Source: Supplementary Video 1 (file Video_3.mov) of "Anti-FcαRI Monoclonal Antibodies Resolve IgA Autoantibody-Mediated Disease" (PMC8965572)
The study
The authors build a mouse model of linear IgA bullous disease, a skin blistering disease with IgA autoantibodies against collagen XVII. They inject human IgA against mouse collagen XVII (anti-mCOL17 hIgA) into ears and study neutrophils and the human IgA receptor FcαRI, which mice normally lack.

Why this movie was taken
It films LysEGFP mice, whose neutrophils are bright green (EGFP) and do not carry human FcαRI. One ear received PBS, the other 35 µg anti-mCOL17 hIgA, into the skin. Blood vessels in the ears of anaesthetised mice were filmed 48 hours later by intravital fluorescence microscopy (10X air lens, GFP filter), one frame every 0.5 s for about 20 min. The recordings appear one after another: the first frame is labelled PBS, the last anti-mCOL17 hIgA. The exact changeover is not known from the two frames available. A clock is printed top left; scale bar 10 µm.

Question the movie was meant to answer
How do neutrophils lacking human FcαRI behave in and around ear blood vessels after each injection?

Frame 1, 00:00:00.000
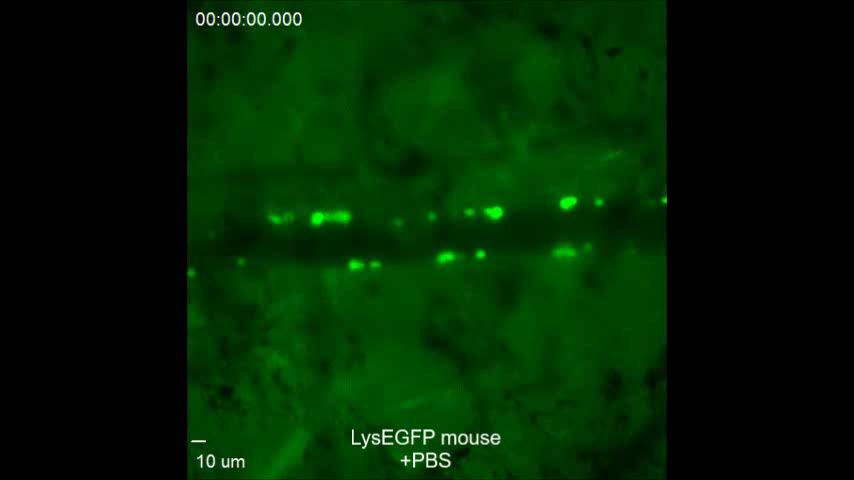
Neutrophils in this PBS-injected ear lie along the inner margins of a small skin vessel, and none stands out in the surrounding dermis. EGFP marks the cells, while the unlabelled blood leaves the lumen as a dark band roughly 30 µm wide. That width and the cells lining both walls suggest a venule, the usual site of neutrophil exit.

In skin venules generally, selectins on the endothelium catch passing neutrophils and let them roll. Chemoattractants then activate integrins, so cells arrest, crawl and cross the wall. Some rolling occurs in uninflamed skin, and injection or handling can increase it, so wall contact here need not mean disease. One frame cannot separate rolling from firm adhesion. Several paired or elongated signals may be neighbouring cells or one moving cell blurred or recorded twice, so I would not count them yet. Dimmer spots could be out-of-focus neutrophils or monocytes, which express less EGFP in this reporter line.

The experiment asks whether IgA against collagen XVII, a protein anchoring basal keratinocytes, changes this behaviour. In human neutrophils, IgA complexes cross-link FcαRI and trigger release of LTB4, which recruits more neutrophils. These cells lack that receptor, so if it is required, antibody should add little beyond this PBS baseline.

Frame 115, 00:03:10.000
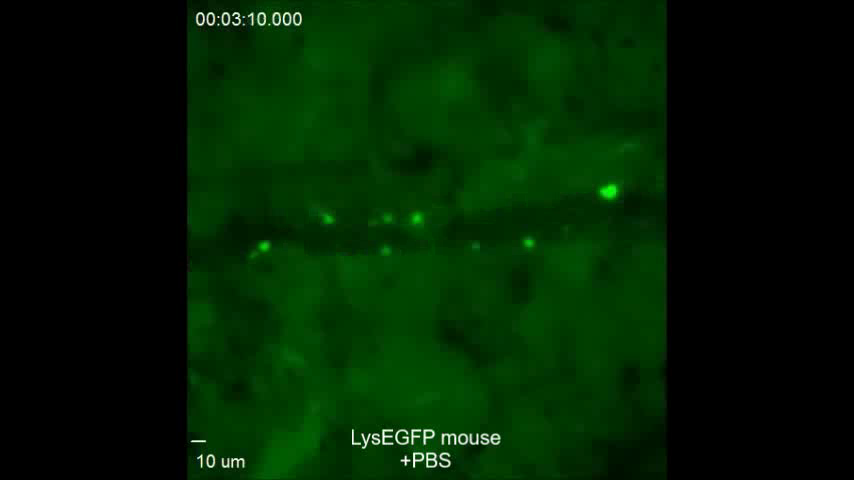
Neutrophils on this venule's wall are doing two things at once: many are arrested, while others roll past them, and none visibly leaves the vessel. About sixteen bright cells each hold one place on the wall for a minute or more, shifting no more than about 11 µm, which fits integrin-held arrest. Signals that appear between them for a single 5 s sample fit rolling cells. Over 3 min 10 s the bright signals along both margins thin from about fifteen to about nine, and the dermis gains none.

The arrest is reversible. Seven of those long holds end between 1:05 and 1:30, mostly in the near segment, while cells on the far upper margin stay sharp and in place, so release into the blood is likelier than lost focus. The far upper group itself holds for about two minutes, then lets go just before 3 min. A PBS ear therefore does not give a baseline of rolling alone: the needle, the fluid or handling may have activated this endothelium enough to stop cells for minutes, although no exit follows.

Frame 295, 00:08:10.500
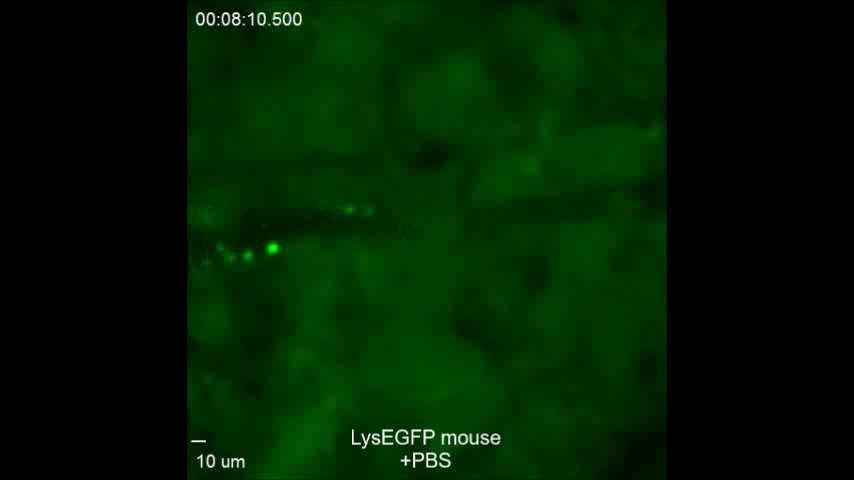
Neutrophils arrested on this venule are letting go one after another, and few new ones stop. At the start of this interval both margins still hold arrested cells: seven stay on the wall for 70 s to more than 4 min, creeping at under about 6 µm per minute, while others roll by. Those in the middle are gone by about 4 min 25 s and those in the far segment by about 6 min 10 s; the last, on the near upper wall, leaves at about 8 min 5 s. Only two or three bright cells remain near 7 min 20 s, before a new row of about four appears along the lower wall, so arrivals have not stopped.

The dark lumen fades in the middle while the whole field slides about 20 µm sideways, so drift in depth is probably hiding that part. The far lumen is still visible when its cells vanish, however, so those cells probably detached and were not replaced.

One bright cell appears roughly 70 µm from the venule at 6 min 30 s, but is absent 50 s before and after. Neutrophils usually crawl at about 10 µm per minute, so it was probably passing through another small vessel. I still see no convincing exit into the dermis.

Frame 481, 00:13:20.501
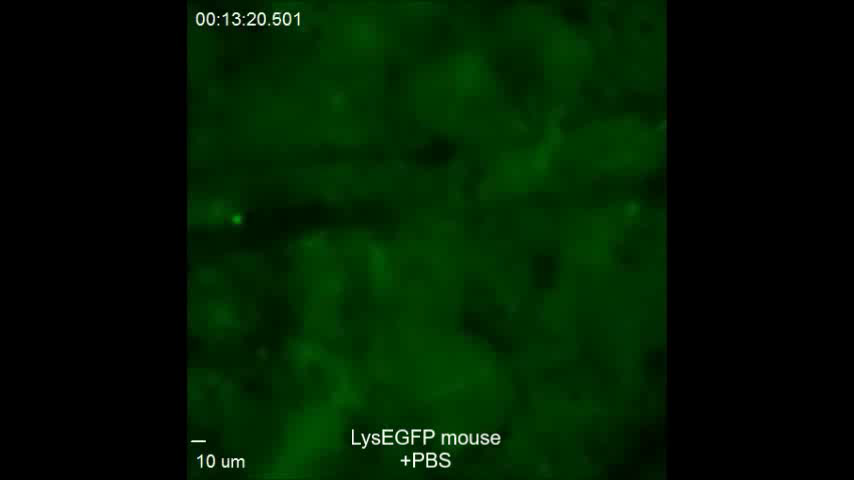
Neutrophils are reaching this PBS-injected venule in waves, and nearly all let go again, but one place on the wall holds them longer. One dim cell remains by 9 min, about six or seven line the near segment from 9 min 55 s to 10 min 45 s, then numbers fall until one bright cell sits on the upper margin. The near lumen stays dark and distinct throughout, so focus drift cannot readily explain this emptying. Changing delivery from upstream or variable capture is likelier.

On the near lower wall, bare at 9 min, one bright cell stops at about 10 min and is there in every sample until about 11 min 35 s, creeping some 7 µm in a minute. Others catch beside it, making a clump of two or three, and the group is gone by about 12 min 5 s. That is arrest or very slow crawling, not just repeated brief capture, and the stopped cell may itself be slowing those that touch it. Dimmer signals about 65 µm from the venule come and go, probably in another small vessel; I see no exit.

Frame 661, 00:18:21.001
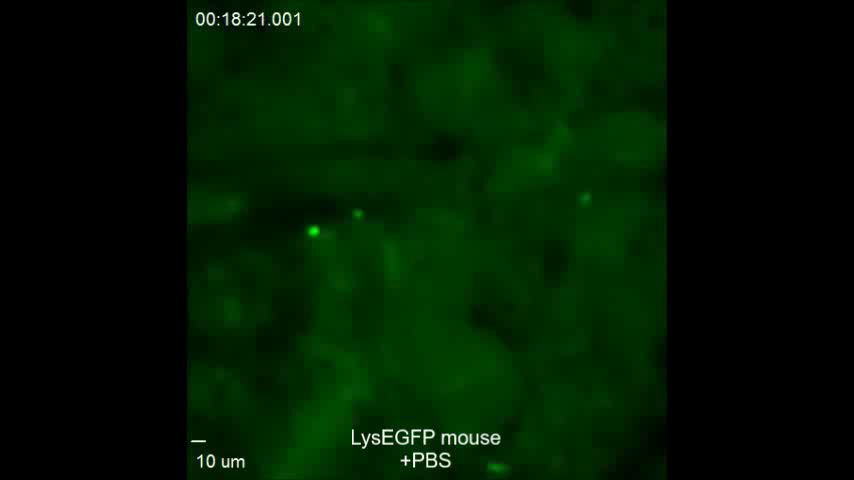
Neutrophils are again touching the whole length of this PBS-injected venule, but sparsely and for a short time; none now holds one place as long as the cells arrested earlier. One to three bright cells touch it until about 16 min, with only one clear cell at 15 min 51 s; about five are spread along it by 17 min 31 s, and three remain at 18 min 21 s. Cells have returned to the far segment, so its earlier loss was reversible, which fits fluctuating delivery or capture rather than lasting blockage.

One stretch of lower wall in the near segment catches cells again and again: one slows there for about half a minute from 14 min 5 s and then moves on, and others pass after 17 min. The bright cell there at 18 min 21 s entered only about 20 s earlier, after the cell seen at 17 min 31 s had moved downstream, so this is repeated capture by an adhesive patch or slower local flow, not one long hold.

An elongated neutrophil newly appears about 170 µm from the venule, too far to have just crawled from it. It probably sits in another vessel, though it may have crawled in from outside the field. I see no exit from this venule.

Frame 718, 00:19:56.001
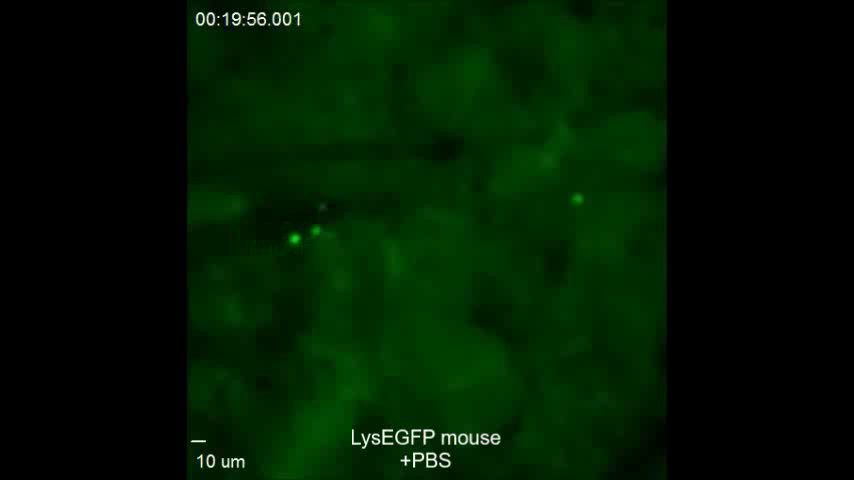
Neutrophils are rolling along this PBS-injected venule in a stop-and-go way. The bright cell on the near lower wall advances about 25 µm in 15 s, then some 70 to 80 µm in each of the next two 15 s intervals, overtaking a dimmer neighbour that also speeds up. It alternates slow stretches with brief runs of about 9 to 12 µm/s, and leaves through the far end by about 19 min 25 s. Average speeds of roughly 2 to 5 µm/s in one direction are far too fast for crawling and fit selectin bonds breaking under flow, so blood runs from the near to the far segment.

The near lower wall empties and then refills with other cells, one almost exactly where the bright cell had been, which again favours repeated capture there. In the far segment, one dim cell, which trailed behind the bright one, stops at about 19 min 20 s and stays nearly still to the end, briefly arrested.

The distant elongated neutrophil is gone after one sample and a signal appears about 80 µm farther on within 5 s, so another vessel now looks much likelier than crawling. I see no exit.

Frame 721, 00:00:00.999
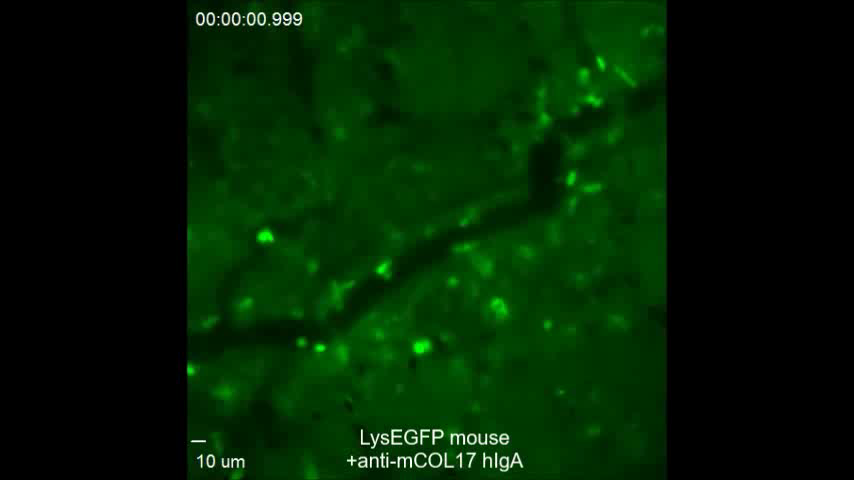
Neutrophils in this second ear, 48 h after anti-mCOL17 hIgA, already appear to occupy the dermis as well as the vessel margins. This is a separate recording of another vessel, so recruitment before this moment was not filmed. Dozens of EGFP-positive cells are visible, against three clear ones at the end of the PBS film. Many line the dark lumen; others lie in the dermis, most of the bright ones within about 60 µm and dimmer ones to beyond 100 µm, several irregular or elongated as crawling cells often are. A cluster surrounds the sharp bend and the segment beyond it, perhaps a favoured exit site.

This weakens my expectation that antibody would add little without FcαRI. Complement, other IgA-binding receptors, resident-cell signals or contaminants in the antibody might have drawn cells in; FcαRI could still amplify recruitment. Some dermal signals may instead be monocytes or macrophages, or cells in unseen capillaries, and one field per ear cannot exclude local variation. A single frame cannot show rolling, arrest or exit.

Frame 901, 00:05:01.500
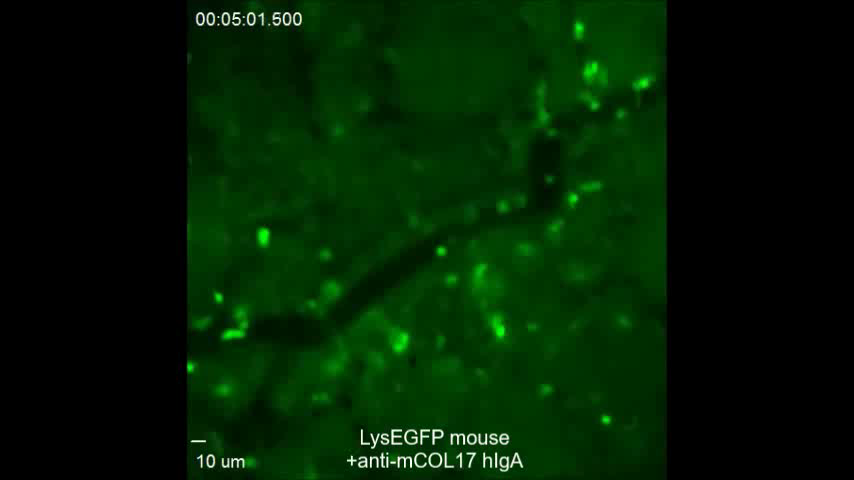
Neutrophils in this antibody-treated ear show rapid turnover along the vessel wall and slow crawling in the dermis. Most round cells on the venule margins are replaced between samples, which fits the rolling seen with PBS, and they slow markedly on the near segment's lower wall. At least one is truly arrested: on the lower wall of the gentler bend it holds its place for just over 2 min, then leaves.

A side branch opens into the near end. One bright round cell stays put at its upper part, while others pass it and roll slowly down the branch to the venule, at about 0.5 to 0.9 µm/s. This branch is therefore a further source of cells.

Below the venule, two bright cells shift only about 11 to 15 µm in 5 min, and one stretches out a trail and then becomes compact, as in amoeboid crawling. At about 3 µm per minute, they are probably searching tissue rather than swarming toward a strong attractant. Of the two elongated cells beside the sharp bend, one keeps its place and the other creeps about 13 µm along the outer side of the wall. I see no wall crossing, so the bend remains unproven as an exit site.

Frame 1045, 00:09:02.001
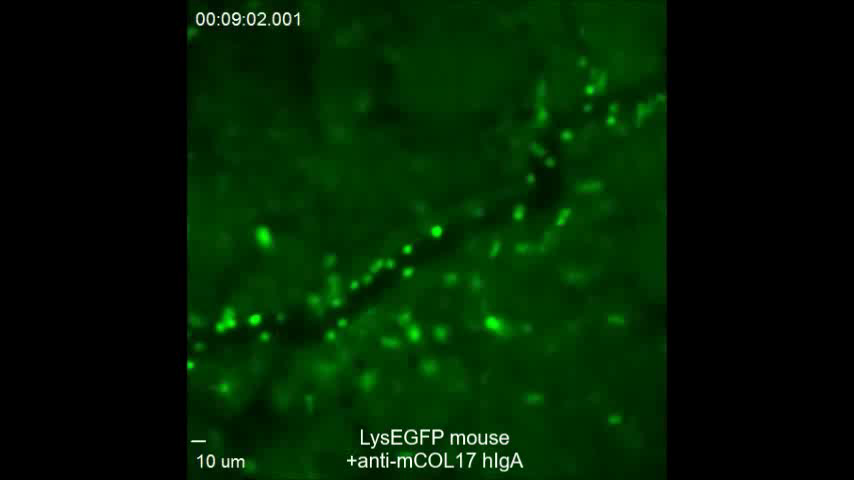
Neutrophils keep streaming along this venule in bursts, while those beside it and in the dermis move far more slowly. At 8 min 22 s the straight segment carries about five cells, all in its upstream part, with the downstream part bare; within 15 s a bright pair has crossed to the gentler bend, and at 9 min 2 s about eight are strung along the whole segment, mostly on the upper wall. That speed fits surges of rolling cells rather than local crawling, though delivery and capture cannot be separated.

One round cell at the upper margin of the first, gentler bend stays put from about 5 min 20 s to 9 min 2 s beside a dim elongated cell that also keeps its place, so both are either firmly arrested or already just outside the wall. The cell on the outer side of the sharp bend keeps creeping, about 13 µm in 4 min, roughly 3 µm per minute: a crawling pace.

Dermal cells drift about 5 to 12 µm in different directions, and a bright group below the venule resolves into separate cells. This supports searching over swarming. I still see no wall crossing.

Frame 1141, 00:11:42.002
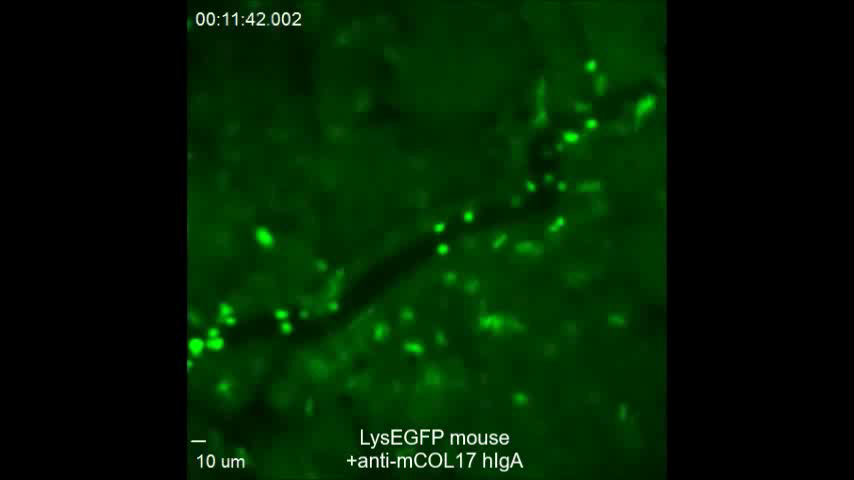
Neutrophils now seem to travel along this venule in successive waves, from the sharp bend toward the near end, as flow-driven rolling predicts, and more of them are on the wall: about 28 bright signals on average, against about 19 in the first minutes. The string on the straight segment at 9 min 2 s gives way to a crowded near segment 25 s later. A second group is near the sharp bend at 9 min 57 s, along the straight segment at 10 min 22 s and mostly in the near segment by 10 min 47 s. One unusually bright cell, if the same throughout, covers about 160 µm, then 70 µm, in successive 25 s intervals, before slowing to about 0.5 µm/s where cells repeatedly bunch at the near end. That suggests stickier endothelium or slower flow there.

Not all cells roll. One stops at the inner corner of the sharp bend at about 10 min 26 s and is there in every later sample while others pass or briefly bunch against it, so it is firmly arrested. At the gentler bend, the round cell disappears between 9 min 6 s and 9 min 51 s, after about 4 min; its elongated neighbour stays, and bright signals there afterwards are passing cells.

Dermal cells shift only about 5 to 10 µm, without converging. I see no wall crossing.

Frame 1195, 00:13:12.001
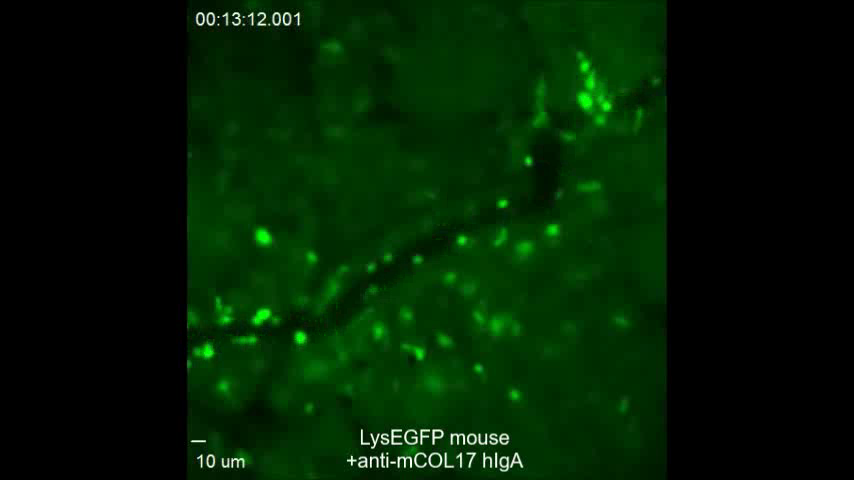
Neutrophils are rolling down the whole venule, and a fresh supply is entering from upstream. About three bright cells, just past the sharp bend at 12 min 27 s, reach the straight segment 15 s later, the gentler bend by 12 min 57 s and the near end at 13 min 12 s. At roughly 3 to 6 µm/s, they match the rolling in the PBS ear. Other cells move down a branch beyond the sharp bend, and about six now crowd where it meets the main vessel. Branches joining in the flow direction support a venule.

The cell arrested at the inner corner of the sharp bend is last clear there at about 12 min 16 s, after nearly 2 min, so even firm arrest ends in release. At the near end, a bright cell at the outer edge of the upper wall, where the side branch opens, sends out a thin process that points away from the lumen from about 12 min 10 s. By 13 min 6 s a narrow signal stands almost apart from the rounded remainder. This is the closest thing yet to a cell leaving, but the process lies along the side branch, so it may instead be crawling inside that branch.

Most dermal cells barely shift. One newly appears about 80 µm below the venule and moves some 12 µm in 15 s, too fast for crawling, so probably within a capillary. I see no definite wall crossing.

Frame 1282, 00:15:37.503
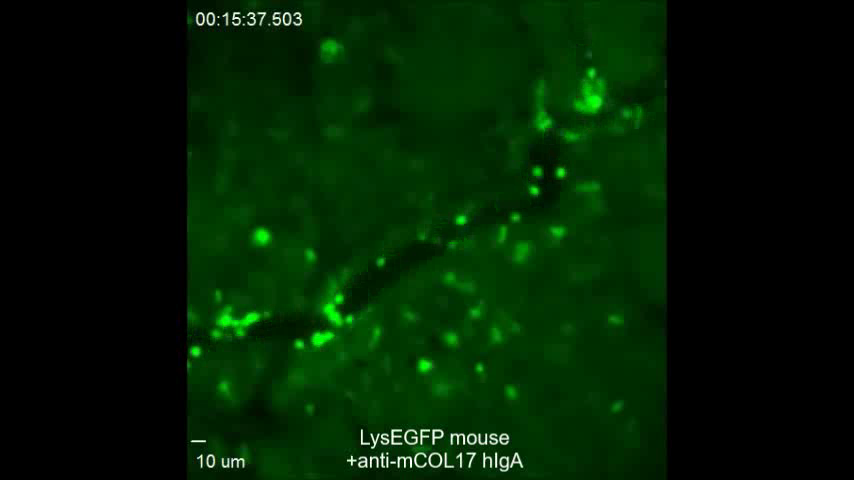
Neutrophils keep rolling down this venule in bursts, bunching where their passage slows and then mostly spreading out again. The crowd at the branch junction loosens by 13 min 37 s. About 25 s later cells line almost the whole venule, and by 14 min 27 s they pack the near end. If these are the junction cells, they averaged about 4 µm/s, within the earlier rolling range. The junction refills at least once, so supply continues.

The near-end chain thins by 15 min 12 s, then clumps re-form there and on both walls of the gentler bend. That favours temporary slowing, from stickier endothelium, weaker flow or cells catching on one another, over lasting arrest.

The thin process at the near end is now a separate narrow cell. It stays put until about 14 min 30 s, then shifts about 5 µm away from the venule, while the wall beneath it clears and refills. It could be a cell outside the wall, or one gripping the inside of the side branch that opens here. A stretched dermal neutrophil becomes compact about 11 µm deeper, a crawling pace, while its neighbours shift less and do not converge. I see no definite wall crossing.

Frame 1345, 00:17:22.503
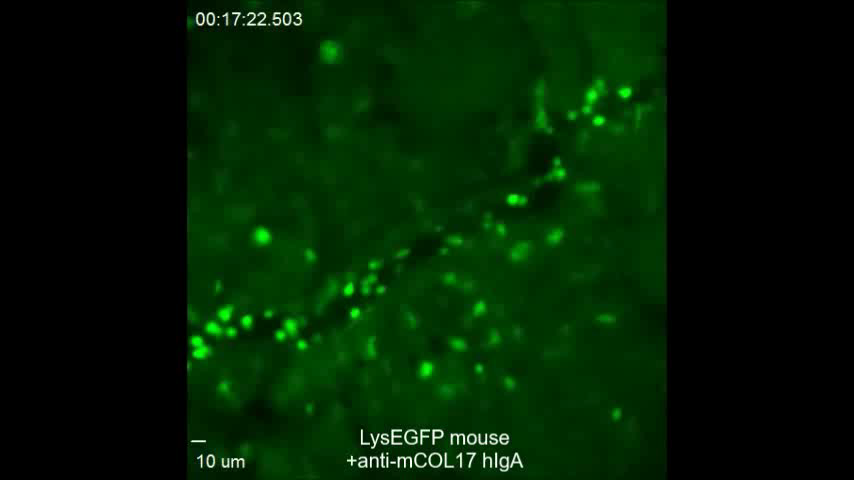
Neutrophils are piling up at two sticky stretches of this venule while others keep rolling past, fed by both upstream branches, which carry cells into the junction beyond the sharp bend. At the near end, where the side branch opens, a bright core on the upper wall is present in every sample for 1 min 45 s, while the cells around it turn over. They form a chain reaching toward the lower wall by 16 min 27 s, then separate by 17 min 7 s. A small core of arrested cells may be slowing new arrivals: in other venules, rolling neutrophils tether to adherent ones through L-selectin and PSGL-1. Rapid replacement at one spot could look the same.

The gentler bend's lower-wall clump keeps changing size, then gives way to separate cells by 17 min 22 s, so its holding is reversible. On the straight segment's upper wall, one cell stops from about 16 min 6 s to 17 min 21 s, creeping only about 10 µm while others roll past, so slowing is not confined to those two stretches.

Dermal cells shift only about 3 to 7 µm in differing directions, and the narrow cell beside the near end moves about 5 µm farther up the side branch. Two signals about 30 µm above the venule appear only around 16 min 47 s, probably in a capillary. I see no wall crossing.

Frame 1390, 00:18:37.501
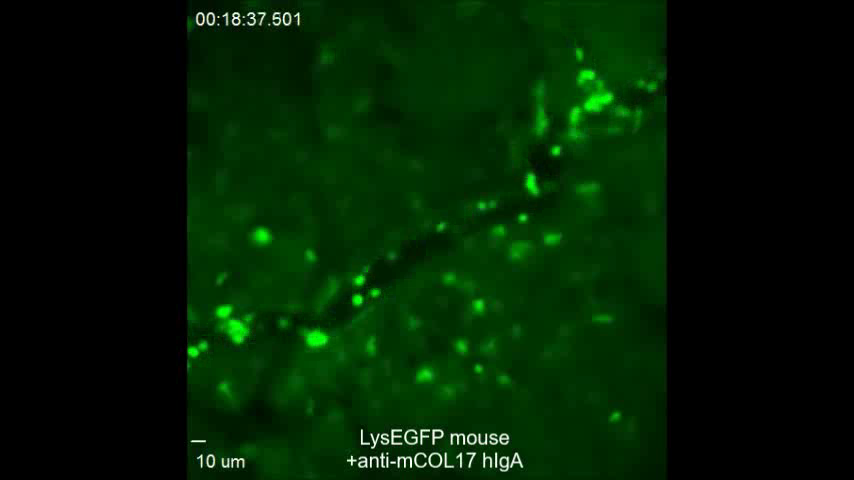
Neutrophils keep catching and releasing at the venule's sticky stretches, and the branch junction now looks like a third. At the near end, cells bunch under the bright core until they span the lumen at 17 min 47 s, then separate within 10 s; a smaller clump re-forms by 18 min 37 s. The core has now been present in every sample for 3 min, supporting arrested cells that slow new arrivals, although these frames cannot prove identity.

The gentler bend's lower wall gathers a row, empties by 18 min 27 s and holds a dense clump 10 s later, so its capture remains reversible. Upstream, cells accumulate at the junction from 17 min 57 s onward as both branches deliver them, while spaced cells still roll on. Delivery thus seems to outpace passage there.

One bright cell far above the venule fades over about 40 s while its neighbour stays bright, so it probably moved out of the focal plane. Most dermal cells shift only 2 to 5 µm. I see no wall crossing.

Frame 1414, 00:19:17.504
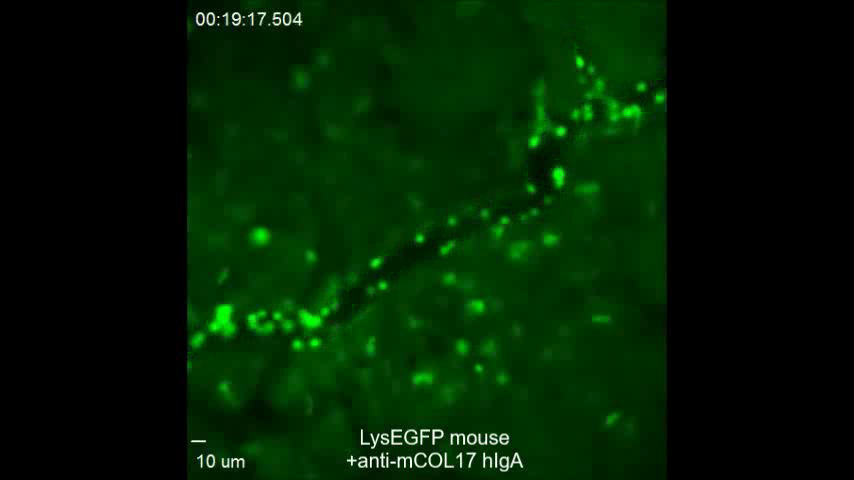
Neutrophils held up at the branch junction are now being released down the venule, so the backlog I described there was temporary. The dense junction clump breaks into spaced cells by 19 min 17 s, while a wave passes the sharp bend at 18 min 42 s, lines the straight segment by 18 min 52 s and reaches the gentler bend over the next 20 s.

That bend acts as a leaky trap: its lower-wall clump splits at 18 min 52 s, clears 5 s later, re-forms by 19 min 2 s, then spills along the near segment. If the cluster beside the near end at 18 min 57 s is the released clump, it moved about 5 µm/s, within the rolling range. Whole groups letting go together suggests weak, shared bonds or changing flow.

The bright near-end core remains, now 3 min 40 s, so lasting arrest looks confined to that spot. A dermal neutrophil below the venule elongates with little displacement. I see no wall crossing.

